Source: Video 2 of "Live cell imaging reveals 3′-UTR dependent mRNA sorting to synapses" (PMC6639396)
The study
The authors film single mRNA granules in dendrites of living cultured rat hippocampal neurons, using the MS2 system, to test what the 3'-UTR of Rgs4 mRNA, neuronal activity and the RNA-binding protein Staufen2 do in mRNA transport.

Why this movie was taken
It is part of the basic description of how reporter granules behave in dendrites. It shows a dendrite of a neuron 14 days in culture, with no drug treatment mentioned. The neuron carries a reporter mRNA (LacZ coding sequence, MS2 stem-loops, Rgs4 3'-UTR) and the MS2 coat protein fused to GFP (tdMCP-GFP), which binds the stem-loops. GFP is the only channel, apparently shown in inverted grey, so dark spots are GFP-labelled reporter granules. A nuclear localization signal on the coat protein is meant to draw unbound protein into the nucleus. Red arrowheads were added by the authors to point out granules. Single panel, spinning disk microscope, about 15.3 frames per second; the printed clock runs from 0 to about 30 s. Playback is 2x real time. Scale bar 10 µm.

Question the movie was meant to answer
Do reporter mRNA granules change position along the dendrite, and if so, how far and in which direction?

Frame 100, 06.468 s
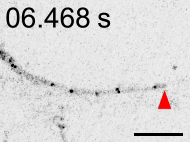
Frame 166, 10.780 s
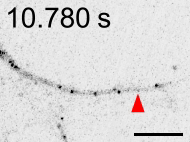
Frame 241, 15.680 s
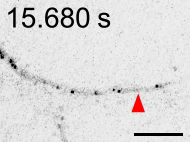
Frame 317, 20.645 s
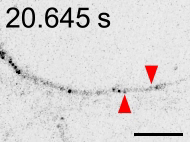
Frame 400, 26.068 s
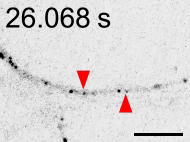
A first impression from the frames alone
Outward runs repeatedly fail, reverse or vanish in one short zone just beyond the somal-side cluster. Seen: the first outward traveller (3.7 s) turns back after about 3.4 µm, near 4.4 s. Outward granules leaving at 20.3 s and 22.2 s are lost after about 4 µm. The inward run that starts near 9.7 s first appears about 3.7 µm from the cluster, with no visible origin. Four events therefore share nearly the same place, and only the first traveller is seen to get through, on its second try. Inference: a local barrier or switching point may sit there, such as microtubule ends, a polarity change, an organelle, an unseen branch, or a place where the shaft leaves focus. The earlier notes listed these events but did not link them by position. Four events in one dendrite could coincide by chance.

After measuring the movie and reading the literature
Moving mRNA granules fade near one dendrite stretch
In one dendrite, one mRNA granule turned, one appeared and two faded from view within about 2 micrometres of each other, but two runs also crossed that stretch, one each way, and the fading looks more like granules leaving the thin focal plane than hitting a barrier, although depth was not recorded.

One limit comes first: the movie has a single plane and a single label, so whether a granule changed depth or met an obstacle cannot be tested directly.

The four events are real (4 of 4). Granule A runs outward, turns about 3.5 µm beyond the bright cluster, turns outward again and travels on. Granule B appears in mid-shaft and runs inward. Outward granules C and D are lost. Their positions, 7.65, about 7.35, 8.37 and 9.18 µm, span 1.83 µm, more than the reader's own limit of 1.5 µm. The four alone look clustered (p = 0.014), but they were chosen after the fact; among all eight turns, stops, starts and losses on that stretch, such a group arises in 43% of shuffles.

Two runs cross the zone, A outward and E inward; the reader missed E. Two of three outward granules are not seen beyond it, so a partial barrier is not excluded. However, only one of the four events is a turn. C and D neither stop nor turn: they keep moving while their light falls. A fades there just as sharply and recovers.

The best reading, about 65%, is one ordinary reversal plus granules leaving or entering the thin optical section. The width of C, D and A does not grow while they fade. The same holds for one granule each in Movies 7 and 3 that faded and came back, and the Movie 7 granule reappeared in another branch. So fading without widening is compatible with a granule that still exists, though it does not prove a change of depth.

Several measurements go against simple versions of this. The shaft as a whole is not out of focus. C and D fade on its lower side, but E is bright there. D ends at a permanent side stub, C ends 1.09 µm from it, and B does not start there. C and D fade over a shorter path than the granules in Movies 7 and 3. No onward path was found, and the stub is no brighter afterwards.

The paper reports multidirectional granules and movement between branches. Its kymograph of this movie covers a more distal part, and Fig. 2 and Supplementary Fig. 2 do not analyse sites. Reversal of dendritic lysosomes at actin patches is published. What remains is a list of four positions in one dendrite, which does not hold as a shared zone.

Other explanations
1. Chance coincidence with no shared local cause, about 15% as a full alternative (chance also contributes to the best explanation). For: 43% of shuffles when all eight events count; four events chosen after the fact. Against: p = 0.014 for the four alone; C and D both fade on the lower side.
2. Local barrier or switching point (microtubule ends, polarity change, actin patch, organelle), about 10%. For: 1 true reversal (A) in the zone and 2 of 3 outward granules not seen beyond it. Against: A and E cross, one each way; B, C and D change brightness rather than stop or turn. Untestable here: no cytoskeleton label.
3. Defocus of the whole shaft, about 5%. For: A, C and D fade and B appears there. Against: no dip in shaft profile; E bright.
4. Bleaching or granule disassembly, about 5%. For: C and D lose light without widening. Against: abrupt loss of the brightest mover while neighbours persist; A, S7 and S3 granules fade the same way and recover. Not directly excluded for C and D.

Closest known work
Nearest: PMC6639396 (opened, the source). Same reporter and movies; reports multidirectional granules and movement between branches; does not map turns, losses or appearances to a site.
PMC6669925 (passages opened): lysosomes stop, reverse or anchor at F-actin patches in dendrites and at spine bases, with shifted-mask control. It already holds the idea of a local reversal site, for other cargo and with an actin label.
PMC10946522 (passages opened): beta-actin and Arc mRNPs run and rest in both directions; random-walk statistics, not fixed sites.
PMC11737055 (passages opened): Rac1 mRNA moves from dendrite into spines after mGluR activation; stimulated and labelled.
PMC5411814 (abstract opening only): kinesin cargo enters spines along microtubules.
Left as new: only the position list for four events in one dendrite, which does not hold as a zone.

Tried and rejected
- Whole-shaft defocus: no dip in the cross-section profile at 7-9 µm, f201-300.
- Lower side of the shaft as a sufficient cause of fading: rejected, E is bright there.
- Spot widening as proof of defocus: absent in C, D and A, but absent also in the S7 and S3 fades, so it does not discriminate.
- Lasting docking in the stub: 73.8 before, 75.2 after; brief rises coincide with passing A, D or E.
- Onward path of C and D, prior path of B, straight-line search over 8 frames: nothing convincing; visible tracks score 50 and 58. Curved or slow paths were not tested.
- Halo of C after loss: none clear in smoothed frames f333-341 (a check picture).
- Clustering: p = 0.014 for the chosen four, 0.43 for all eight.
- Frame repeats or splices: none.

